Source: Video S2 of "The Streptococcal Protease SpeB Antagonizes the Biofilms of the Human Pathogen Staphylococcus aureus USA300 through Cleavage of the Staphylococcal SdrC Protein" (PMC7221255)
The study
The authors ask whether SpeB, a cysteine protease secreted by Streptococcus pyogenes, affects growth and biofilms of S. aureus strain USA300, which can occupy similar niches on human skin.

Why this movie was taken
As the untreated comparison for the SpeB movie. USA300 biofilm was grown for 24 h in an imaging dish in TSB with added NaCl and glucose, washed, then incubated without protease (methods say PBS alone; the legend says media vehicle in PBS). Single panel, differential interference contrast, 60x, inverted microscope with environmental chamber. No fluorescent marker; grey levels are optical contrast only. One frame every 10 min, 37 frames, printed clock 0 to 360 min. Scale bar 10 µm.

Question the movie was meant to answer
Does the arrangement of cells in the biofilm change over 6 h, and if so, how?

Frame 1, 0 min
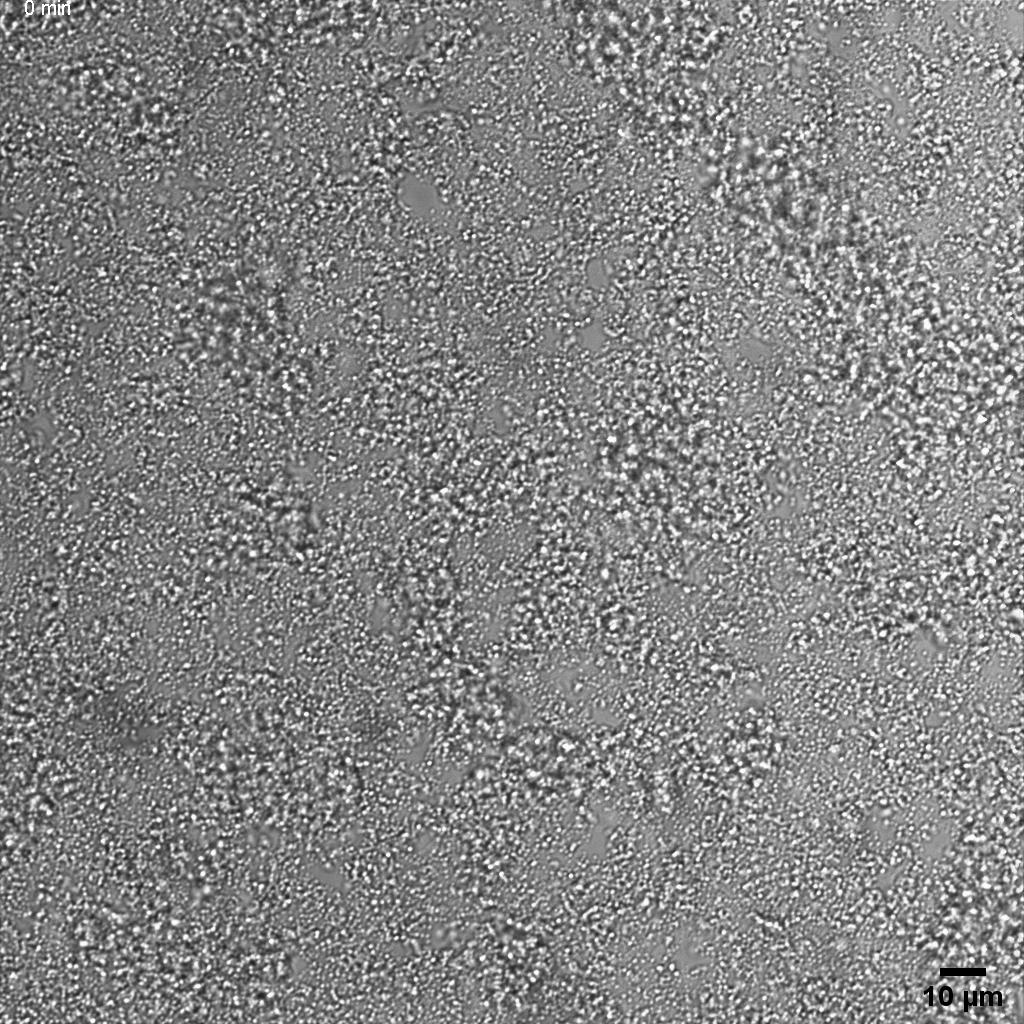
The system is a 24-hour biofilm of *S. aureus* USA300: non-motile cocci, each about 1 µm across, held to the dish and to one another by a matrix that DIC does not resolve. In USA300 and related strains, other work points to a matrix rich in surface adhesins, released cytoplasmic proteins and extracellular DNA. Added salt and glucose favour this growth, partly because fermentation of glucose acidifies the medium and restrains the agr quorum-sensing system. Biofilms can also take themselves apart, through agr-controlled proteases, phenol-soluble modulins and nuclease. An added protease such as SpeB could attack the same protein links, so this movie, probably the protease-free comparison, asks what the biofilm does unaided after washing into a buffer likely to be poor in nutrients.

At the start the biofilm is established and still attached. Cocci carpet almost the whole surface, and in the thinner areas they lie in a layer flat enough to resolve individually. Coarser, partly defocused patches tens of micrometres wide are probably mounds where cells are stacked. Smooth gaps, mostly under 10 µm across, appear to be uncolonised dish or places where washing removed cells. A single frame cannot show whether the cells are alive, dividing or loosening.

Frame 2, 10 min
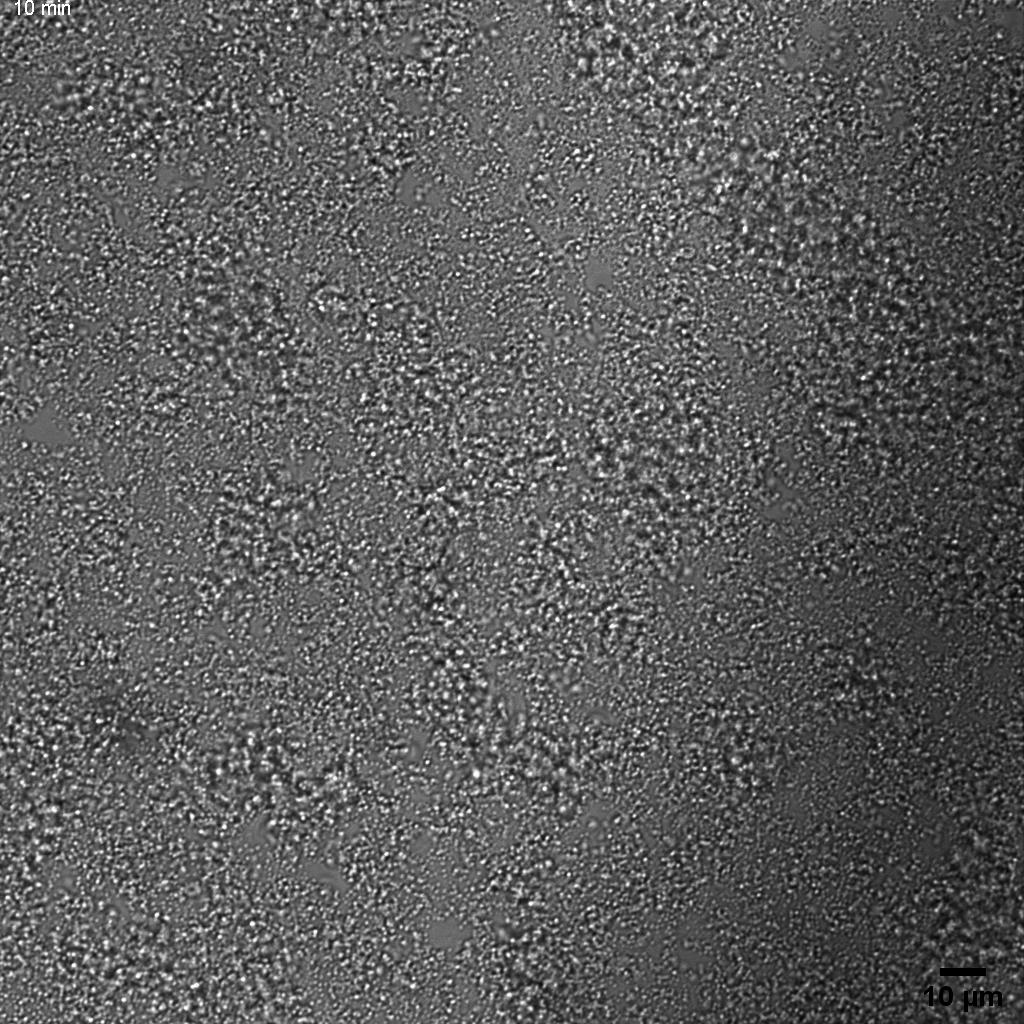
The biofilm stays attached as a whole over these first 10 minutes, but its less firmly held cells rearrange locally. The large mounds, the surrounding carpet and most clearings keep their places, while the margins of the clearings and some small clusters change. The clearing near the left edge grows about threefold, to roughly 50 µm², another opens low in the field, and several others shrink or become dotted with cocci. Toward the lower right, a compact clump stays within about 1 µm of its place while the looser stack beside it breaks up into the carpet.

*S. aureus* has no flagella, and 10 minutes is shorter than a typical division time even in rich medium, so growth is an unlikely cause. More probably, cells loosened by the wash are drifting, jostling and resettling, carried by Brownian motion and residual flow, while matrix-bound cells hold. A slight focus change could also soften the mounds, and the darkening on the right is uneven illumination, not cell loss. Net dispersal is not evident.

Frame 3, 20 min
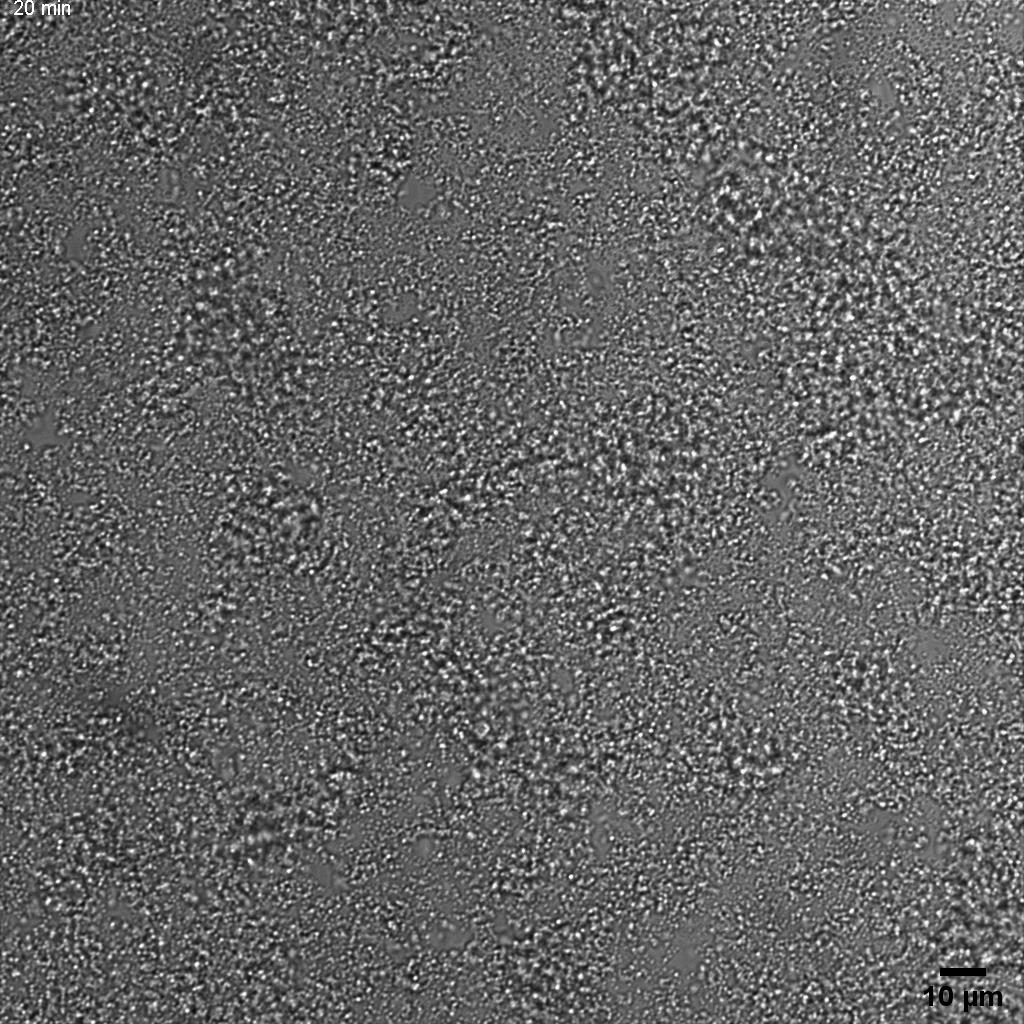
The biofilm keeps turning over locally without coming apart. Its large mounds, including the broad diagonal band at upper right and the central one, hold their places, while the cells between them keep rearranging. The clearing right of centre in the upper half has become hazy and partly occupied, and the one low in the field is less distinct. Meanwhile, clearings have sharpened in the upper left and toward the right edge, and the one at the left edge persists but is less open.

Some clearings open as others fill, leaving the total open area about the same as at 10 min, so the exchange is balanced. Most clearings stay at fixed sites while their margins and contents change. They may therefore be patches where cells attach poorly, visited by a weakly tethered population that shifts and resettles among better-anchored cells, though cells moving out of the focal plane could contribute. Matrix remodelling by the bacteria's own enzymes is possible but untested here. The right side's recovered brightness is illumination, not regrowth.

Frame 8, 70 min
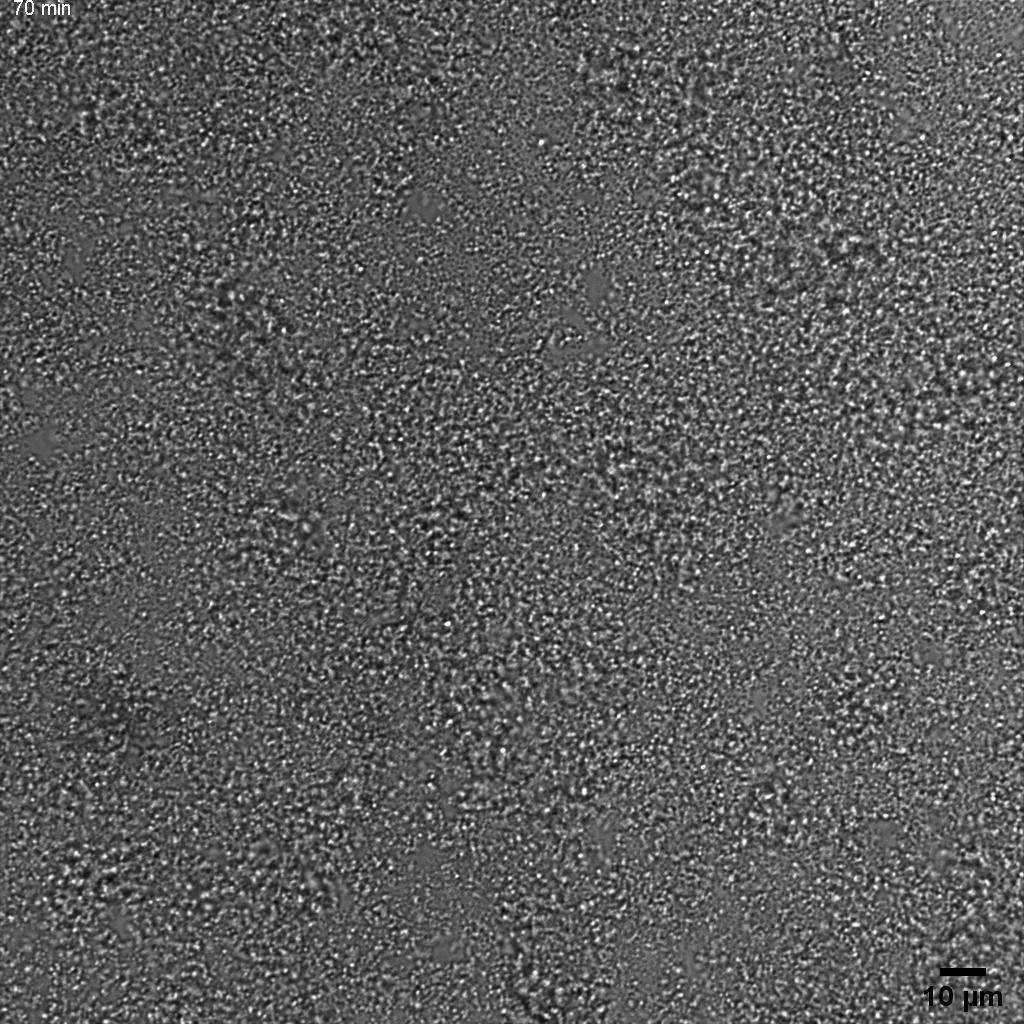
The biofilm is evening out. Its mounds are losing relief while cells spread more uniformly over the dish, and the open area falls by almost half over these 50 minutes. The broad diagonal band at upper right softens gradually, and the central mounds and lower ridges become harder to tell from the carpet. Cocci have filled the clearing below that band, which had opened further by 30 min and was largely occupied from 40 min on.

The mounds also begin to creep. The compact clump at lower right moves about 7 µm toward the bottom of the field relative to the surrounding carpet, and part of the upper-right band shifts about 1 µm the same way between 30 and 40 min. Clearings at the left edge and above centre meanwhile stay in place, so stacked cells appear less firmly held than the layer on the dish.

Probably, loosely stacked cells slump and settle into neighbouring spaces, so redistribution would explain both changes without net loss. Focal drift could also soften the mounds, though it would not readily explain the filled clearing. Division fed by stored or residual nutrients is possible over this time, but no dividing cells can be followed. Widespread detachment is still not evident.

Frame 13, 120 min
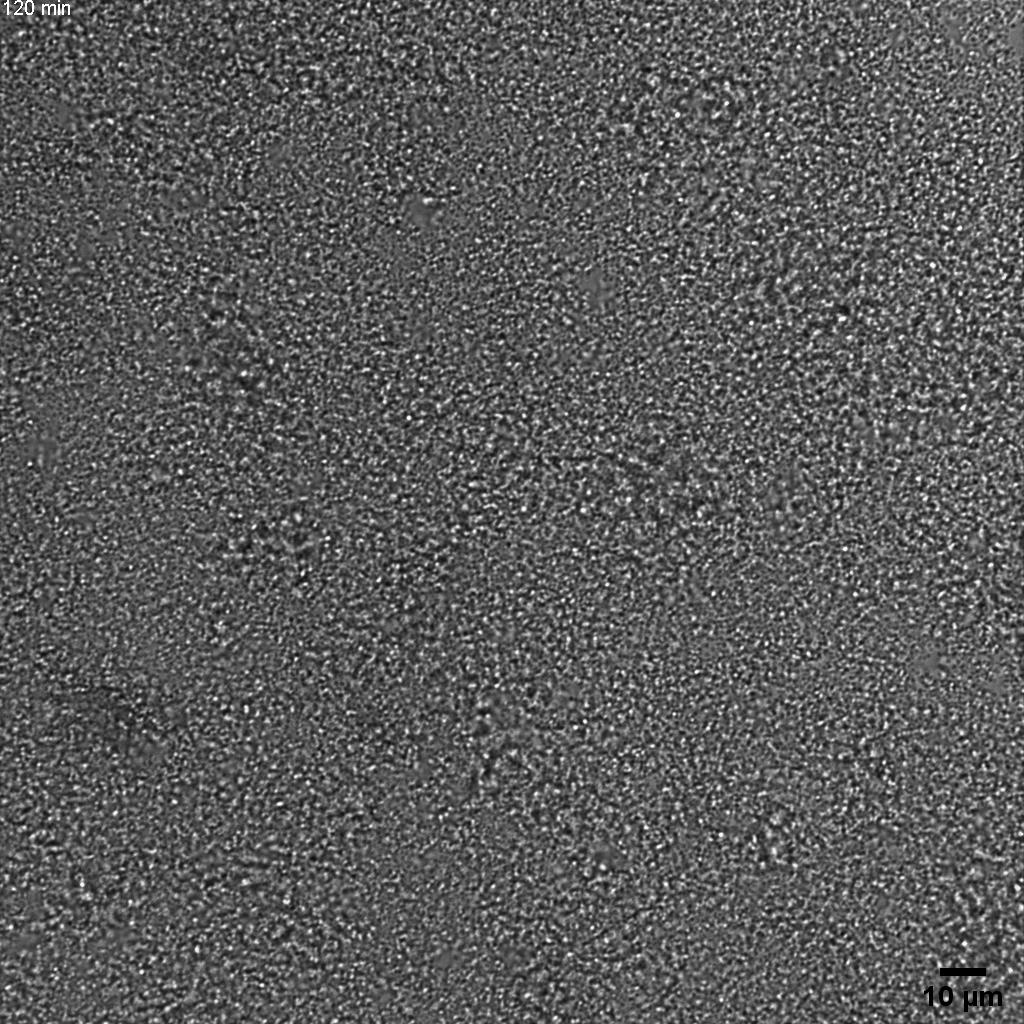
The biofilm keeps levelling, and its cells now form a nearly continuous carpet. Cocci gradually occupy most of the remaining spaces, including those low in the field, and the open area falls by more than half again. The long-lived clearing at the left edge shrinks to a hazy remnant. Two small clearings above centre remain, less sharply bounded. Meanwhile the mounds lose relief unevenly, with coarse remnants surviving at upper right, left of centre and around the centre. The compact clump at lower right also remains distinct and creeps about 5 µm farther toward the bottom of the field.

Loss of relief alongside filling of gaps still favours loosely held cells slumping and settling sideways. Settling of suspended cells, or slow division if the vehicle carries some medium, could add to cover, but neither can be followed here. Slight defocus may exaggerate the flattening, but would not readily explain clearings filling at different times. Widespread dispersal would be expected to leave more bare surface, and the opposite is seen.

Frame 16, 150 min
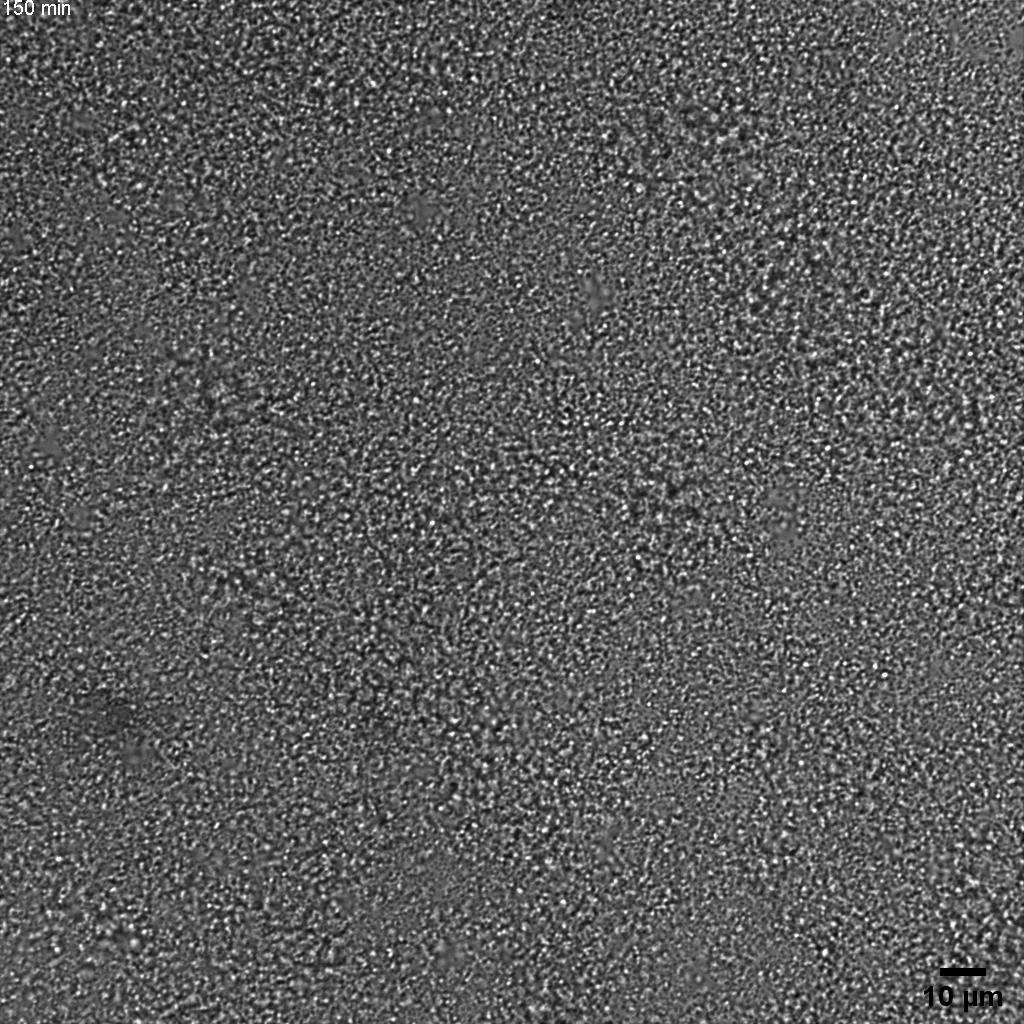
The biofilm stays attached and nearly continuous, while levelling reaches a plateau and its surviving mounds shift over the carpet. Mound relief, which fell over the first two hours, changes little between 120 and 150 min. The two mounds left of centre keep their identity to 130–140 min, then reappear softer and about 10 µm lower by 150 min. Part of the upper-right band is softer. The coarse patch below centre becomes a broader, less sharply bounded rough zone, and the lower-right clump, still distinct at 120 and 130 min, fades from 140 min.

Filling has not run to completion. The small clearings above centre and at the left edge persist as hazy spots, and a faint one right of centre is slightly clearer at 150 min. These fixed openings point to continuing exchange of loose cells over a steadier layer, rather than dispersal. Probably, weakly tethered cocci are still slumping and being carried sideways; slow division could contribute, but neither it nor matrix changes can be resolved.

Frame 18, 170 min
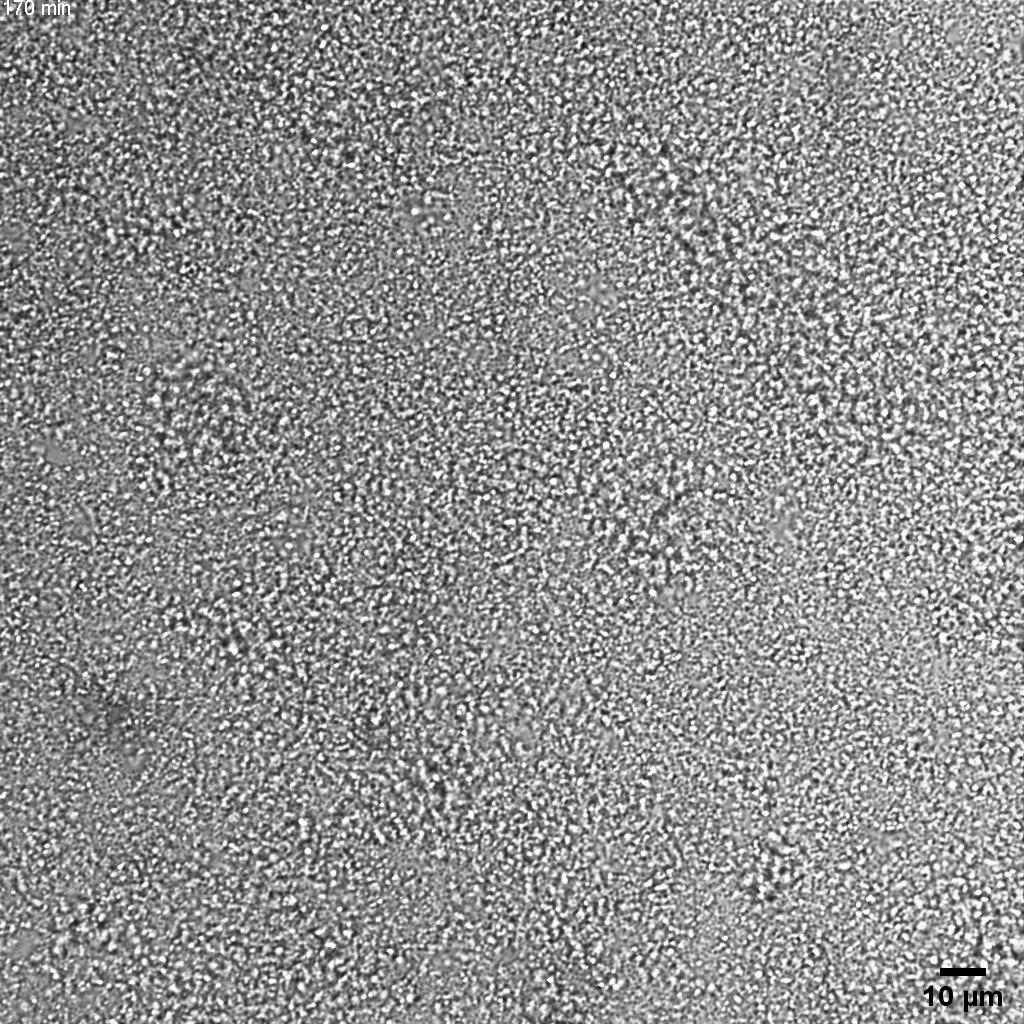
The biofilm stays attached and nearly continuous, and several of its mounds stand out again. The upper mound left of centre regains coarse relief by 160 min and keeps it at 170 min, when the central and upper-right mounds are also distinct. The lower mound left of centre lies roughly 10 µm nearer the bottom of the field than at 150 min, and the compact lower-right clump reappears about 4 µm lower, on the line it was already following. Part of the upper-right band also shifts 1 to 2 µm the same way between 150 and 160 min.

The fading I described at 150 min was therefore not a lasting loss of mounds. Cells may be regrouping locally, as loosely held cocci collide and stick through surface adhesins. However, cocci across the field also look larger and bolder, so a changed focal plane probably explains part of the recovery; the general brightening is illumination, not added cells.

The clearings above centre are now mostly hazy and dotted with cells, while small ones at the left edge and right of centre persist. Displacement of stacked cells continues, without evident dispersal or measurable growth.

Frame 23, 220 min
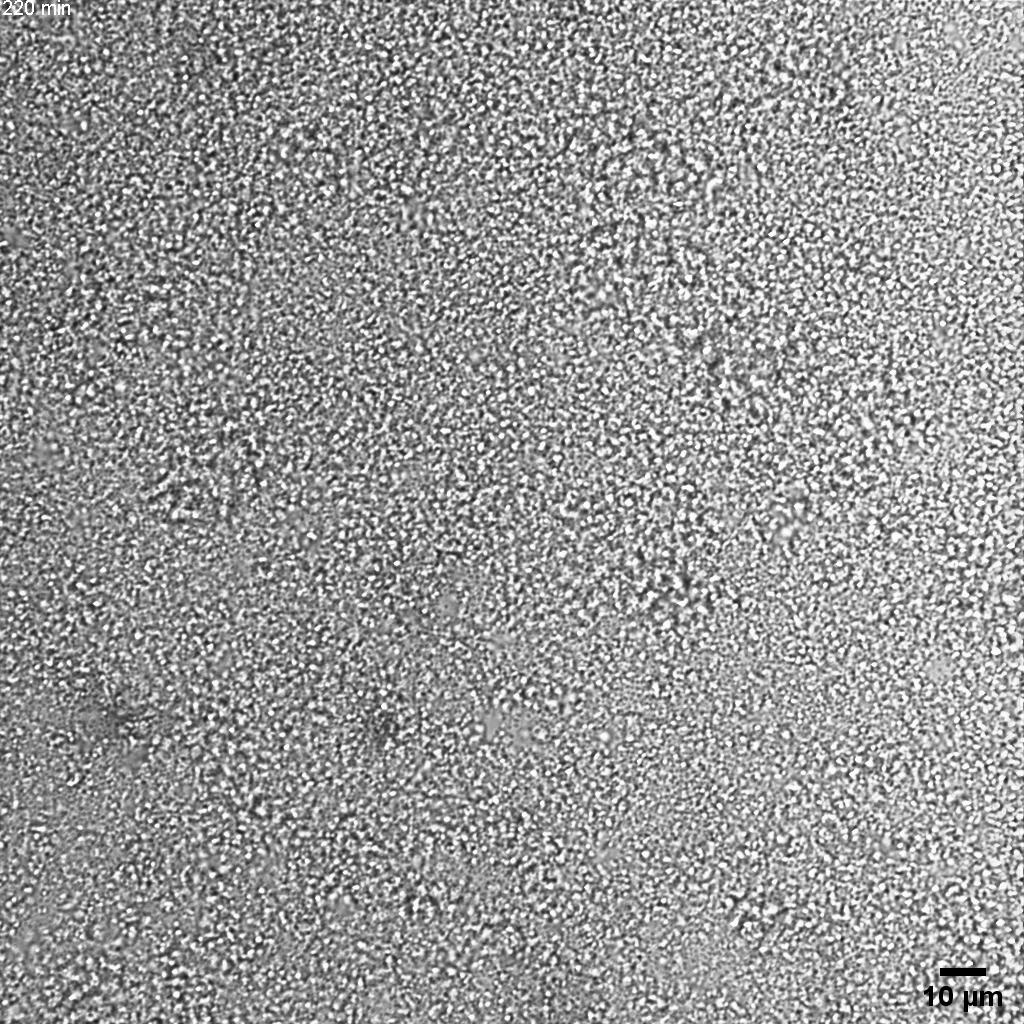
The mounds of the biofilm keep creeping in the same direction, now faster, while the carpet beneath stays put. The central mound, which had hardly moved before 190 min, shifts about 15 µm toward the bottom of the field by 220 min. The upper mound left of centre and the lower-right clump move roughly 5 to 10 µm. From 210 min, a block of cells in the upper-right band travels as a unit, about 2 µm in 10 minutes.

The carpet cells between mounds hold their places to within about 1 µm, as do the clearings at the left edge and right of centre, so stage movement cannot explain the displacement. Flat areas also keep their cell pattern over 50 minutes almost as well as over 10, whereas mounded areas lose more of theirs within 10. The basal layer is therefore anchored and the cells above it are mobile.

Non-motile cocci cannot crawl, so slow flow or convection is probably carrying loosely held upper layers, still bound to each other. The coarse patches below centre and in the lower left have softened, and a small clearing below centre is sharper. Cover stays nearly continuous, with no evident dispersal.

